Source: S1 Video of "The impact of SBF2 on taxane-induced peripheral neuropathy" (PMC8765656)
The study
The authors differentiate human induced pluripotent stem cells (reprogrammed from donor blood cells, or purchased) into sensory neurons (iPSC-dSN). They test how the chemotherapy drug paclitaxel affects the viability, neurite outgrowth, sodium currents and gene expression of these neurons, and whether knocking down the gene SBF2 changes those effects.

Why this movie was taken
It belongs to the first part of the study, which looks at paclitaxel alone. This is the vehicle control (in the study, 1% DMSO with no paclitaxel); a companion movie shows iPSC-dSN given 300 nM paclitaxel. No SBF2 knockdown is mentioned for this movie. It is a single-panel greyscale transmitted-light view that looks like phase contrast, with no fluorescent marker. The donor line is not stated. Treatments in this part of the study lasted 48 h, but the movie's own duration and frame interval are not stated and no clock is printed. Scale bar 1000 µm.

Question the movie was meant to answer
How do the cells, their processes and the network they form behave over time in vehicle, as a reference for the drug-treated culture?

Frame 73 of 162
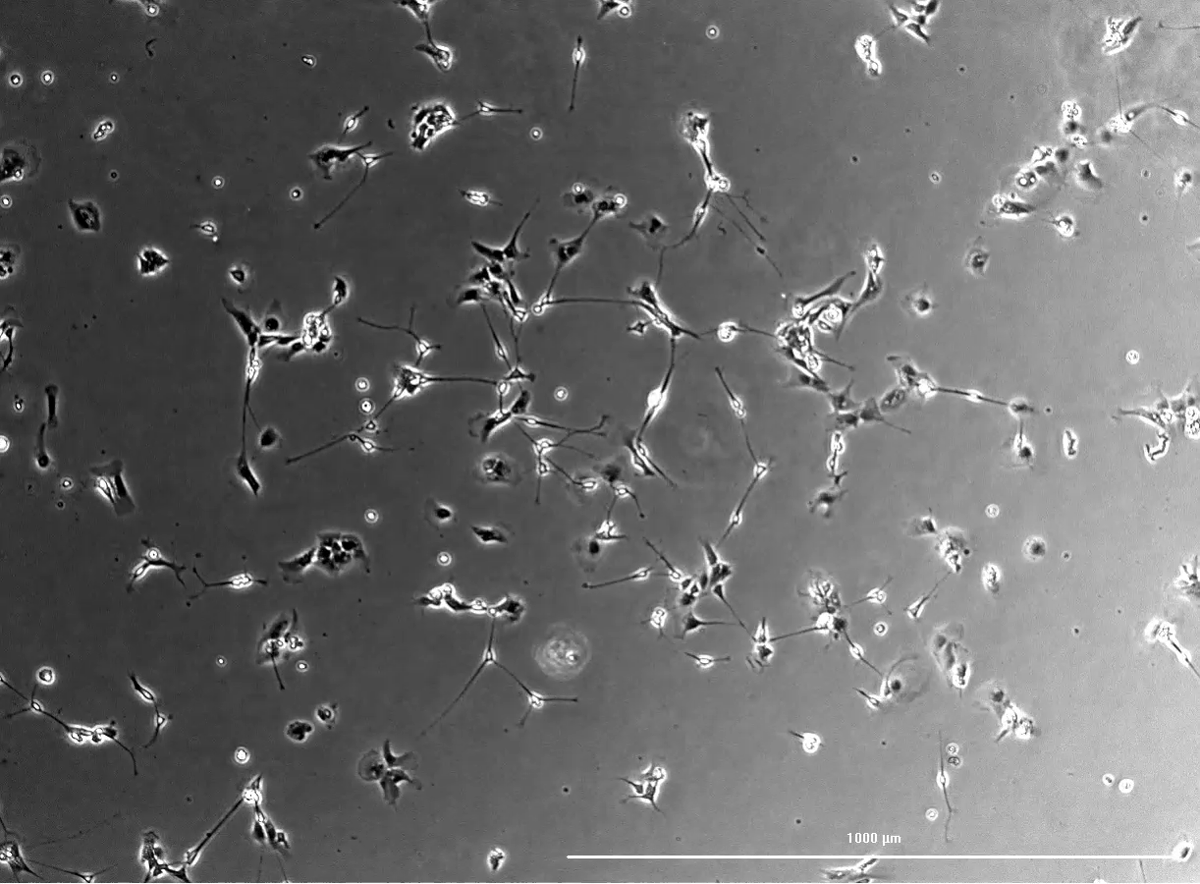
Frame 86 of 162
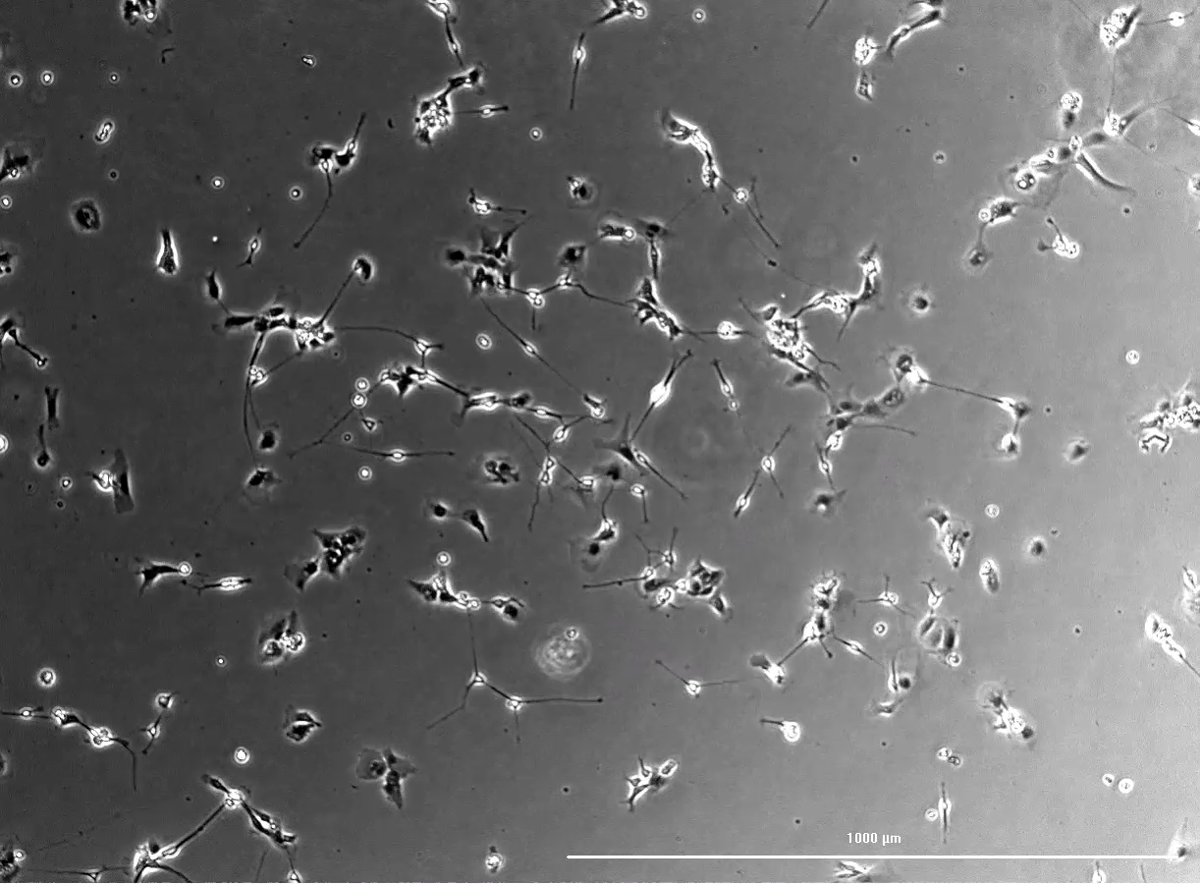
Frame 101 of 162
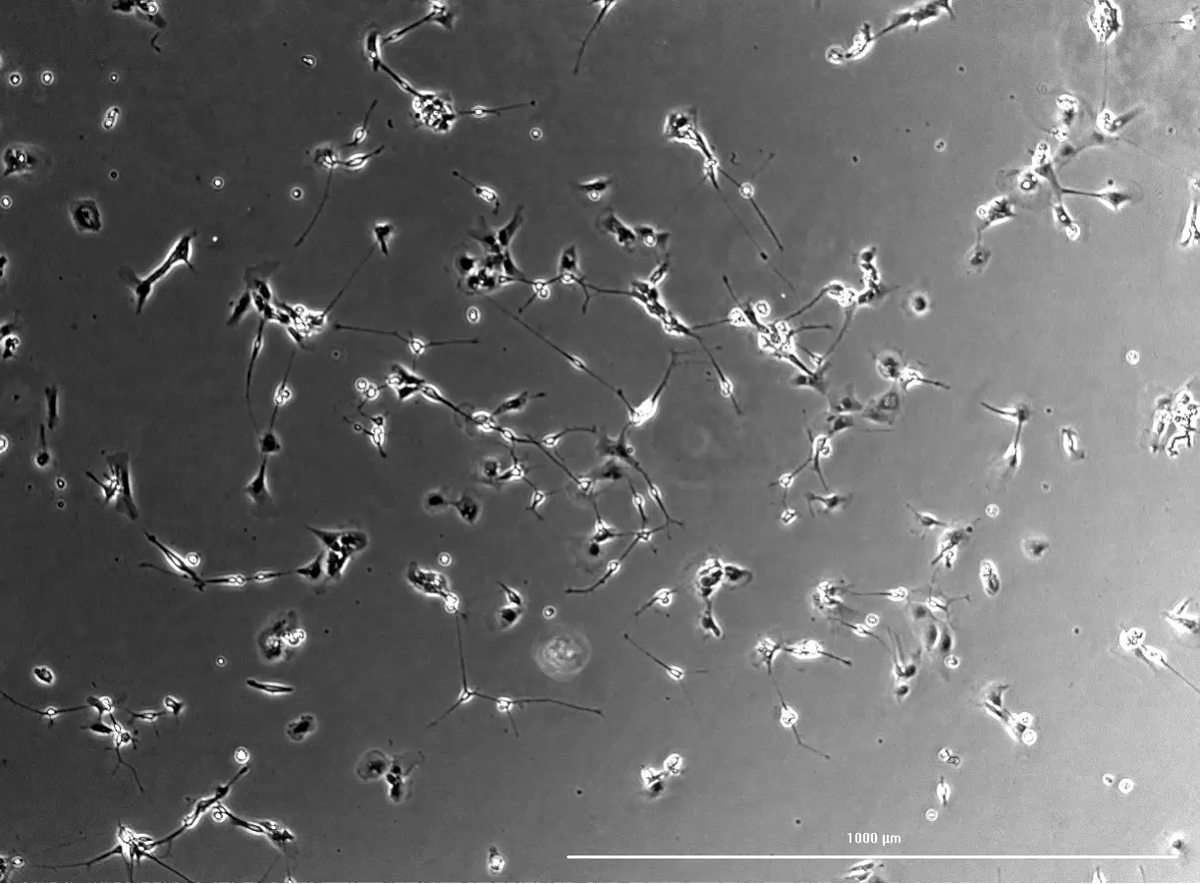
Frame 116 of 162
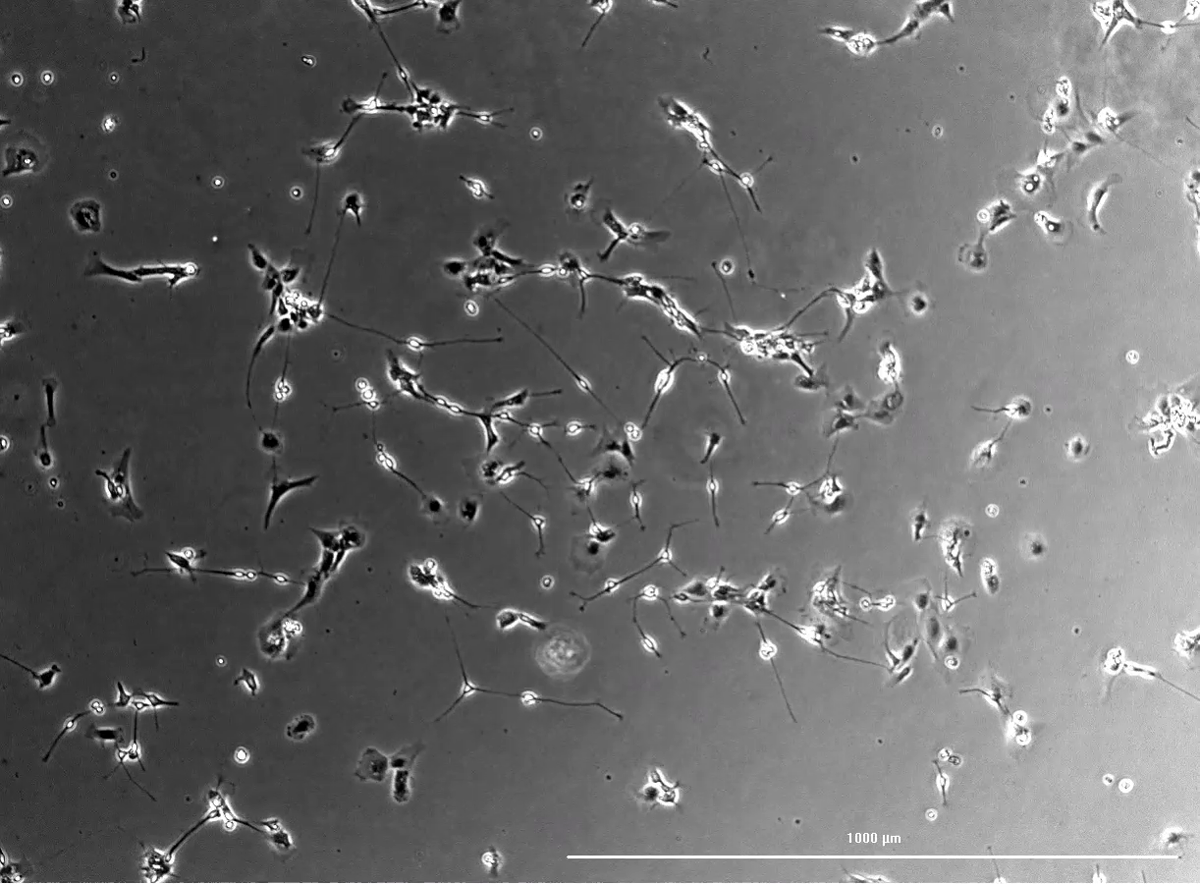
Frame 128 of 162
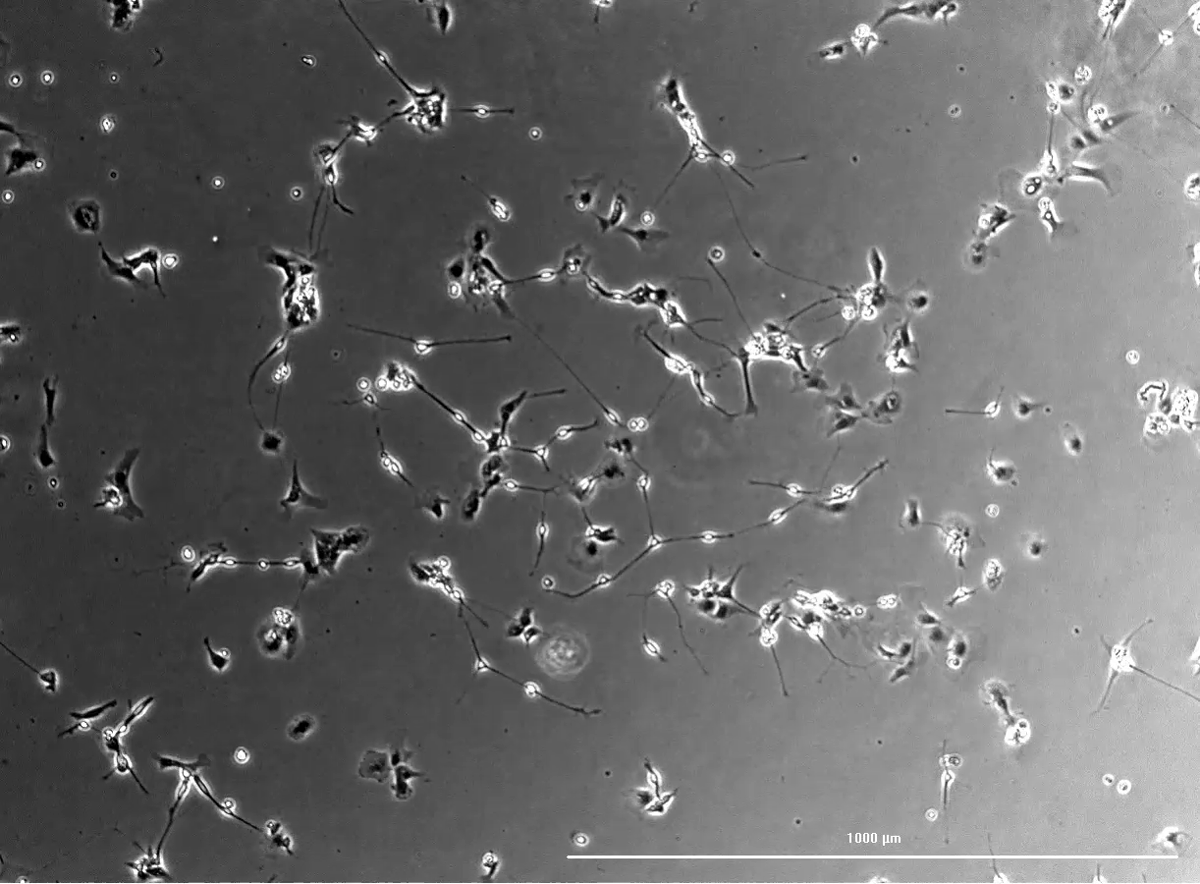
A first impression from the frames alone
A motile cell appears to draw out a straight tether as it leaves its group, possibly neurite growth by towing. A compact, partly phase-dark cell sits on a short stalk beside the far-left group near frame 73. It lies progressively farther away at frames 86, 97 and 115-119, joined throughout by one thin straight strand. I estimate roughly 100 µm of separation at frame 86 and 180-190 µm by 115-119. The strand is no longer visible as a continuous link at frame 124, and the cell body remains. The notes treat dark cells mainly as aligning along existing neurites. Here the cell leads and the strand lengthens behind it. Axons are known to lengthen under sustained pulling, so a non-neuronal cell towing a neurite is plausible. The strand could equally be the cell's own trailing process or a retraction fibre. If it is a neurite, part of the outgrowth measured in this mixed culture would come from the motility of other cells and not from growth cones.

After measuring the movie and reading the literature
A crawling cell draws out a straight strand
In a dish of human stem-cell-derived sensory neurons, one small cell crawled away from its group with a thin straight strand lengthening behind it, but the movie cannot show whether the strand is a neuron's fibre being towed or the cell's own tail.

Labelling, the test that would say which cell owns the strand, cannot be done on this movie. What follows rests on one clean event.

The event is real. A compact cell sits on a short stalk beside the far-left group from about frame 60. Over distinct images from frame 75 to 120 its distance from the stalk's base rises from 52 to about 160 µm, unevenly, with hand-picking error of about 10 µm. The reader's 180-190 µm is too long. The cell's own travel is 194 µm, against about 41 µm for the base.

The strand behaves like a taut cord: straight within 3.5 µm while it turns by about 20 degrees. By frame 117 the cell's earlier positions lie 29-75 µm to its side, so it does not mark the path; at frame 97 that test could not tell. No tip is seen ahead of the cell. Beside it a neurite from the upper group grows the other way with a free tip and no cell on it. The strand is not lost at frame 124 as the reader thought; it remains until about frame 150, after the cell has reached the upper group.

Ownership is close to a tie. Width and contrast resemble known neurites, and at frame 142 the strand seems to stop short of the dark cell. Against this, halo hides the junction, the strand signal reaches it at frame 140 and meets a dark cell again at 145-150. The foot at its end joins the mover's arm at 122.

I then looked at other departures from this group. Of four, one is this event, one is an ambiguous second case with two strands and two cells (111 to 192 µm), one showed a thin link of about 50 µm that soon vanished, and one left with no strand. So a long strand is not automatic, but departing cells can be joined by thin links that may be their own tails. I put the towed neurite at 45% and the mover's own process at 45%. The paclitaxel movie, checked in selected frames, gave no lengthening case.

The source paper uses the videos only for network density and measures outgrowth on fixed, tubulin-stained cells. Its sequencing suggests a mixed culture. Towing of axons by moving cells, and axon extension behind moving somata, are both known. This is one new instance of a known kind, and it does not show how much measured outgrowth arises this way.

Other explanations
1. The strand is the mover's own trailing process, the mover being a non-neuronal cell or a migrating young neuron: about 45%. For: the strand joins the side facing the group from the start (frames 60-67, when the body is bright and elongated), and a neighbour trailed a short thin link. Against: apparent gap at 142, partly hidden by halo; the neighbour's link was short and brief, and another cell left none.
2. Adherent retraction fibre laid along the path: about 3%. Against: 29-75 µm between earlier cell positions and the strand at 117.
3. Growth cone leads and the cell follows: about 5%. Against: no tip ahead of the cell in the images examined at 75-127; a free-tipped neurite beside it shows how that looks. A growth cone hidden under the body is not excluded.
4. Artefact or chance alignment: about 2%. Against: present in more than 20 distinct images, blank lines give no signal.

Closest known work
Nearest opened: PMC4532915 (opened), Heidemann and Bray. It recounts Weiss 1941, who described axon towing by migration of the post-synaptic cell, as in the zebrafish lateral line (Gilmour 2004). Same: a process lengthens behind a moving cell. Differs: there the process is known to be an axon. What is left as new is only the setting: one unlabelled event in a human iPSC sensory-neuron culture, with the strand reaching a second group.
PMC5561127 (opened): zebrafish olfactory axons extend as somata move passively away from anchored tips; the nearest precedent if the mover is a neuron.
PMC4515553 (opened): chick sensory neurites towed by electrodes at 40 µm/h to 1 mm.
PMC4101823 (opened): enteric crest cells lead and neurites follow shortly behind; the passages read do not state towing.
PMC7841142 (opened): lateral line; the passages returned do not discuss towing.
PMC6400498 (abstract only): dendrite tips carried by migrating epidermis in C. elegans.
The Weiss and Gilmour originals were not opened. Ten searches found no towing report in iPSC sensory cultures.

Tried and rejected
Frame duplication: 65 distinct images, so frame counts overstate sampling. Substrate trail: rejected by the sideways sweep, late frames only. Loss at 124: rejected. Thinning under stretch: width is resolution-limited and depth has no clean trend. Automatic tail of any departing cell: neither confirmed nor rejected; 1 of 4 departures had no strand, 1 had a short brief one. Clean separation after docking: weakened by halo, by signal reaching the junction at 140 and by renewed contact at 145-150. S2 as a repeat: a constant tether that breaks. No rate per hour, because there is no clock.

